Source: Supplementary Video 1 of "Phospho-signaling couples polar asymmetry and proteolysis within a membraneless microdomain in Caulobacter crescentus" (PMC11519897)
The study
The authors ask what controls whether CpdR associates with PopZ, a scaffold protein that assembles into membraneless microdomains at cell poles. They work in Caulobacter, with purified proteins, and by expressing the Caulobacter proteins in E. coli, where PopZ accumulates as a focus.

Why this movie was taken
It is a FRAP (photobleaching) experiment on a living E. coli cell co-expressing CpdR-GFP and mCherry-PopZ. A 405 nm laser bleaches the GFP in part of the cell. The single grey panel is presumably the CpdR-GFP channel; PopZ is not shown separately. Spinning-disk confocal, 60x objective; the methods give 50 ms between FRAP images, but the movie has no printed clock or scale bar. There are 12 frames of 65 by 64 pixels, showing part of one cell. The first frame appears to be already after the bleach, though this is not stated.

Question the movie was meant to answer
How does CpdR-GFP fluorescence in the bleached region, including the PopZ focus, behave over time after bleaching?

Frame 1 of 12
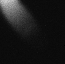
This E. coli cell is a living test tube for two Caulobacter proteins. PopZ assembles into a membraneless scaffold, usually at a pole, and CpdR is a small response regulator. In Caulobacter, unphosphorylated CpdR gathers at the pole and helps the ClpXP protease degrade its substrates; E. coli lacks the dedicated CckA-ChpT pathway that phosphorylates it. Any CpdR-GFP held in the PopZ focus should therefore reflect association with the scaffold, without most of its Caulobacter partners. Bleaching destroys GFP fluorescence but presumably leaves the proteins in place, so signal can return only as unbleached CpdR-GFP moves in and, at the focus, exchanges with bleached molecules already bound.

The cell appears to have just been bleached. CpdR-GFP still fluoresces strongly in the cell body, but its signal falls away along the rod until the far end is almost indistinguishable from background. No focus stands out there, so if PopZ occupies this end, its CpdR-GFP is dark. The decline is a slope rather than a sharp edge, probably because mobile CpdR-GFP was already mixing across the boundary during the bleach, although a laser spot with soft edges would look similar. The bright cytoplasm is the reservoir for any recovery.

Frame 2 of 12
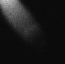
Unbleached CpdR-GFP is diffusing from the bright cell body into the bleached end of the rod. The middle of the cell has brightened and the fluorescent front has moved toward the dark pole, while the reservoir end has dimmed by about 7%. That pairing is what redistribution of a fixed pool predicts, although imaging itself could bleach some of the reservoir. If the frames are 50 ms apart as the methods state, new synthesis is far too slow to contribute, since GFP needs minutes to mature. Bleached GFP flickering back on would probably brighten the region in place, rather than from the bright side inward. GFP in E. coli cytoplasm diffuses at about 3 to 14 square micrometres per second (PMC3182251), enough to cover a good part of a micrometre in that time, so much of this CpdR-GFP is probably not bound to anything large.

The largest relative change short of the pole is a band across the distal rod, where the signal has about doubled. The decline toward the pole flattens there into a shelf, though no part yet rises clearly above the cytoplasm behind it. This may be the first CpdR-GFP held on PopZ, but a noisy diffusion front could look similar. The extreme pole remains nearly dark.

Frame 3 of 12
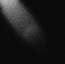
CpdR-GFP is probably beginning to accumulate on the PopZ scaffold. As the fluorescent front moves further toward the dark pole, a faint patch across the distal part of the rod becomes slightly brighter than the cytoplasm just behind it. Free diffusion from the cell body should give a signal that only falls with distance, so a local rise suggests a place where arriving molecules are retained. The patch was barely hinted at in the previous frame, and its brightening argues against it being only signal that escaped the bleach. It is still weak enough to need confirmation.

If this is PopZ, unbleached CpdR-GFP may be binding first on the side facing the reservoir, with the dim pole beyond it either deeper scaffold not yet reached or cytoplasm past the focus. Binding within so few frames would require available sites, either vacant or freed as bleached molecules leave; recovery alone cannot separate these. The outermost pole is slightly brighter but remains far behind the cell body.

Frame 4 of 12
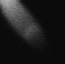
CpdR-GFP is still accumulating at the distal patch, which supports reading it as retention on PopZ. The patch has stayed in place across the width of the rod and is about a quarter brighter, now standing nearly a fifth above the cytoplasm on its reservoir side. A passing diffusion front or one noisy frame would be unlikely to leave a rise that persists at the same position.

The signal also reaches deeper toward the pole, but it fades from the patch's reservoir-facing edge to the tip. PopZ is known to gather robustly at one pole when expressed in E. coli (PMC5347347). If it fills this polar cap, incoming CpdR-GFP is probably binding near the scaffold's edge, releasing and rebinding further in. Such repeated capture would slow its spread compared with free cytoplasm. Distance from the reservoir alone could also explain the dim tip, and without the PopZ channel the scaffold's limits remain a guess. The cytoplasm leading to the patch has brightened modestly, so supply from the cell body continues.

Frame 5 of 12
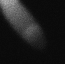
CpdR-GFP is now working its way deeper into the polar region, not just building up at its inner edge. The patch's reservoir-facing border has stayed roughly in place, while the signal beyond it has risen and the rounded pole is easier to make out. The cytoplasm just before the patch changed less, so the newly arriving molecules seem to pass through it and collect further on. That fits a fixed PopZ scaffold that CpdR-GFP can penetrate, with molecules probably hopping between binding sites, rather than a surface that only captures them at its rim.

The tip is still the dimmest part, so filling is incomplete. A cell that is thicker or better focused at the patch could also make it look brighter than its surroundings, but would not by itself explain the continuing gain on the polar side. The gain in this single interval is small, so how fast the scaffold fills remains uncertain.

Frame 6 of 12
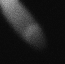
CpdR-GFP is now concentrating in the polar patch well above the level of the cytoplasm that feeds it, the clearest sign so far of binding to a scaffold, presumably PopZ. The patch has brightened to about 1.4 times the cytoplasm just behind it and its inner border stands out better, while that cytoplasm has hardly changed. Molecules can still be diffusing down a gradient here: the fluorescent share of the free CpdR-GFP probably keeps falling toward the pole, and a growing bound fraction lifts the total. Bleached copies may be leaving in exchange, but they are invisible.

The gain is nearly equal through the inner, middle and polar parts of the patch, and only somewhat smaller at the tip. In relative terms the deep side is therefore catching up, rising by about a third or more while the inner side rises by about a seventh. That fits molecules passing through an inner zone that still has sites to fill. The tip remains dimmest, as slowed passage through binding sites would predict, but its smaller volume and greater distance from the reservoir would do the same. Nothing suggests a plateau yet.

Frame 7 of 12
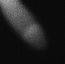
CpdR-GFP keeps loading into the polar patch, and the gain extends through its middle and polar side to the tip, where the rounded cap is better outlined. The patch's small apparent advance is not evidence that the scaffold moved, because the cell itself shifts slightly; its brightening relative to the neighbouring cytoplasm is the safer sign.

That cytoplasm has gained only a little, while the patch gains about twice as much. A binding scaffold would do this even if binding and release were very fast, because it holds more CpdR-GFP in the same volume. More fluorescent molecules must then arrive before its bleached pool is diluted to the level of the nearby cytoplasm. Slow release of bleached CpdR-GFP from its sites would also slow the patch, but should leave it lagging behind cytoplasm at the same distance from the reservoir. No such lag stands out: the patch, between brighter-recovering cytoplasm and the late tip, fills in the order of distance. Delivery along the rod is therefore probably at least as limiting as unbinding, and the smooth decline to the tip fits a permeable scaffold.

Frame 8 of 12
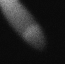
CpdR-GFP continues to load onto the presumed PopZ scaffold, and the whole polar cap takes part. The patch gains again over the cytoplasm just behind it, and its inner, middle and polar parts brighten by nearly equal amounts, with the tip only a little behind. The tip's relative gain, about a fifth, is more than twice that of the inner side, so the inward gradient is getting shallower. The patch keeps its place relative to the rounded pole, as a scaffold seated there should.

The scaffold is still not evenly filled, with signal declining from its inner side to the tip. If release of bleached CpdR-GFP alone set the pace, and free molecules mixed quickly inside, every part should recover in step. The persistent gradient therefore leans toward travel as the main limit: distance from the reservoir, lengthened by repeated binding and release on the way in. Uneven bleaching and the tapering pole could add to it, so this is not decisive. Supply continues, since the adjacent cytoplasm has also gained, and there is no plateau.

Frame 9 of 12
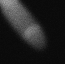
CpdR-GFP now shows a fairly distinct edge across the rod where cytoplasm gives way to the presumed PopZ scaffold. No membrane is needed to hold such a step: if binding sites begin abruptly at the scaffold's edge, free CpdR-GFP can cross it in both directions while the bound pool keeps the total higher inside. A small focus change could also sharpen the edge, but the step has been building over several frames.

In this interval the cytoplasm just behind the edge gained about as much as the inner patch, so the step became crisper without becoming taller. Both sides rising together is what a shared supply of fluorescent molecules should do. The deep side gained slightly more than the inner patch, and the tip rose by nearly a fifth. CpdR-GFP is therefore still working through the cap, and the inward gradient is weaker although it persists. The inner patch's smaller gain could be the first slowing as it nears balance with the cytoplasm, but a single interval cannot show that, and the steady rise at the tip argues against a general plateau.

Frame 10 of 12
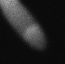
CpdR-GFP is still loading onto the presumed PopZ scaffold, with no plateau. The inner, middle and polar parts of the patch are all about a tenth or more brighter, the strong zone reaches further toward the pole, and the patch now approaches the brightness of the cell body far behind it. The cytoplasm just before it has stayed level and is clearly dimmer, so the step at the scaffold's edge has grown. Free CpdR-GFP there is probably in rapid transit, while binding sites keep a larger share of the molecules that reach the scaffold.

The step is taller but no steeper than in the previous frame, so the border looks softer for its height. Noise or focus could easily do that, and the brightness difference is a safer guide than the edge. The rounded tip has gained about a seventh but still lags, which keeps diffusion through a binding scaffold plausible as the reason for the delay. How much of the bound pool has exchanged stays unknown, because no pre-bleach level is shown.

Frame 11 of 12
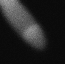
The presumed PopZ scaffold is still exchanging its bleached CpdR-GFP for fluorescent copies, with no clear plateau. The gain is now larger in the middle and on the polar side than at the inner edge, and the strong zone is broader. The tip has risen by about a sixth, the largest relative gain in the cap. It remains dimmest, but it has gone from about a seventh of the inner patch's brightness just after the bleach to nearly half. The inward gradient is therefore flattening, as expected if molecules entering at the inner side work through the scaffold.

The cytoplasm beside the patch remains dimmer than both the patch and the distant cell body. Besides holding only free molecules in transit, it probably receives dark CpdR-GFP released from the scaffold, which would dilute the fluorescent supply and help keep recovery slow. That return flow is invisible here. The visible cell body has dimmed by a little over a fifth since the first frame, most of it early on, so it has paid for part of the recovery. The continued gain suggests much of the bound pool is exchangeable, but without a pre-bleach level I cannot give a fraction.

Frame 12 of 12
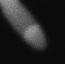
The presumed PopZ scaffold ends the movie still gaining fluorescent CpdR-GFP. The patch is brighter in all its parts and now slightly exceeds the visible distant cell body, while the cytoplasm between them has stayed level and dimmer. The patch stands about 1.6 times above that cytoplasm. Free diffusion in a plain rod of this shape would not make such a dip and rise, so CpdR-GFP is being retained at the pole while staying exchangeable.

The tip has gained as much as the inner patch, about an eighth of its own level, and reaches half the inner patch's brightness. The inward gradient persists but is still flattening, consistent with repeated binding and release slowing travel through the scaffold, and with distance and the tapering pole. Together, the frames fit one mobile supply of CpdR-GFP that diffuses along the rod and binds reversibly at the pole, where a larger total pool at the far end takes longest to refill. Recovery has not levelled off, and without a pre-bleach level or confirmed frame interval, I cannot give a mobile fraction or an exchange rate, or exclude a stably bound minority.

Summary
PopZ forms a membraneless scaffold in this E. coli cell, and CpdR-GFP appears to move between free cytoplasm and binding sites on it. Bleached molecules stay dark, so recovery reports unbleached molecules arriving. In frame 1, CpdR-GFP fluoresces in the cell body while the distal pole is nearly dark. By frame 2 (0.05 s if the stated 50 ms interval applies) fluorescence spreads poleward and flattens into a shelf. A patch rises above the neighbouring cytoplasm in frames 3-4 (0.1-0.15 s), is about 1.4 times as bright by frame 6 (0.25 s), and about 1.6 times by frame 12 (0.55 s). The cap fills from its inner side, but the tip gains steadily, rising from about a seventh to half of the inner patch's brightness. The visible cell body dims by nearly a quarter, most of it early, while total fluorescence in view grows by about 80%. Much of the supply therefore comes from the part of the cell outside the frame, and imaging bleach is not dominant. The movie fits diffusion along the rod into a larger, reversibly bound polar pool.

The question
CpdR-GFP fluorescence returns to the bleached region, first in the cytoplasm and then in the presumed PopZ focus, which ends clearly brighter than the cytoplasm next to it. The movie answers this clearly in qualitative terms: compare frame 1 with frames 4, 6, 9 and 12. It supports CpdR-GFP being mobile and able to enter the scaffold, and probably associating with it reversibly. Quantitatively the answer is partial. The cytoplasm has slowed, but the patch and tip have not levelled off. There is no pre-bleach image, PopZ channel or printed clock, so I cannot give a mobile fraction, half-time or binding lifetime, or exclude a stably bound minority.

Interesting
First, binding seems to exchange quickly. A simple diffusion model with fast binding fits the spread and the cap's delay better than one where molecules stay bound for several frames, so delivery along the rod probably limits recovery. If the cell is about 1 micrometre wide, the fitted diffusion at 50 ms per frame is near 4 square micrometres per second, within the 3-14 reported for GFP in E. coli (PMC3182251). That supports the interval, but width and model are assumptions. Bleaching half of the focus, and comparing free GFP or a non-binding CpdR, would test this.

Second, enrichment is about 1.6-fold and still rising, so it is a minimum set by incomplete recovery, not a measure of affinity. Pre-bleach ratios across CpdR and PopZ levels would give the true value, and a non-phosphorylatable CpdR mutant would test whether phosphorylation reduces binding.

Third, the patch spans the rod's width with a fairly distinct inner border (frames 9, 12). PopZ may fill the polar cap as a separate phase; in Caulobacter its condensates exclude DNA and ribosomes (PMC9512792). I am fairly sure of the border, and guessing about exclusion here. Imaging mCherry-PopZ with DNA and ribosome markers would show it.

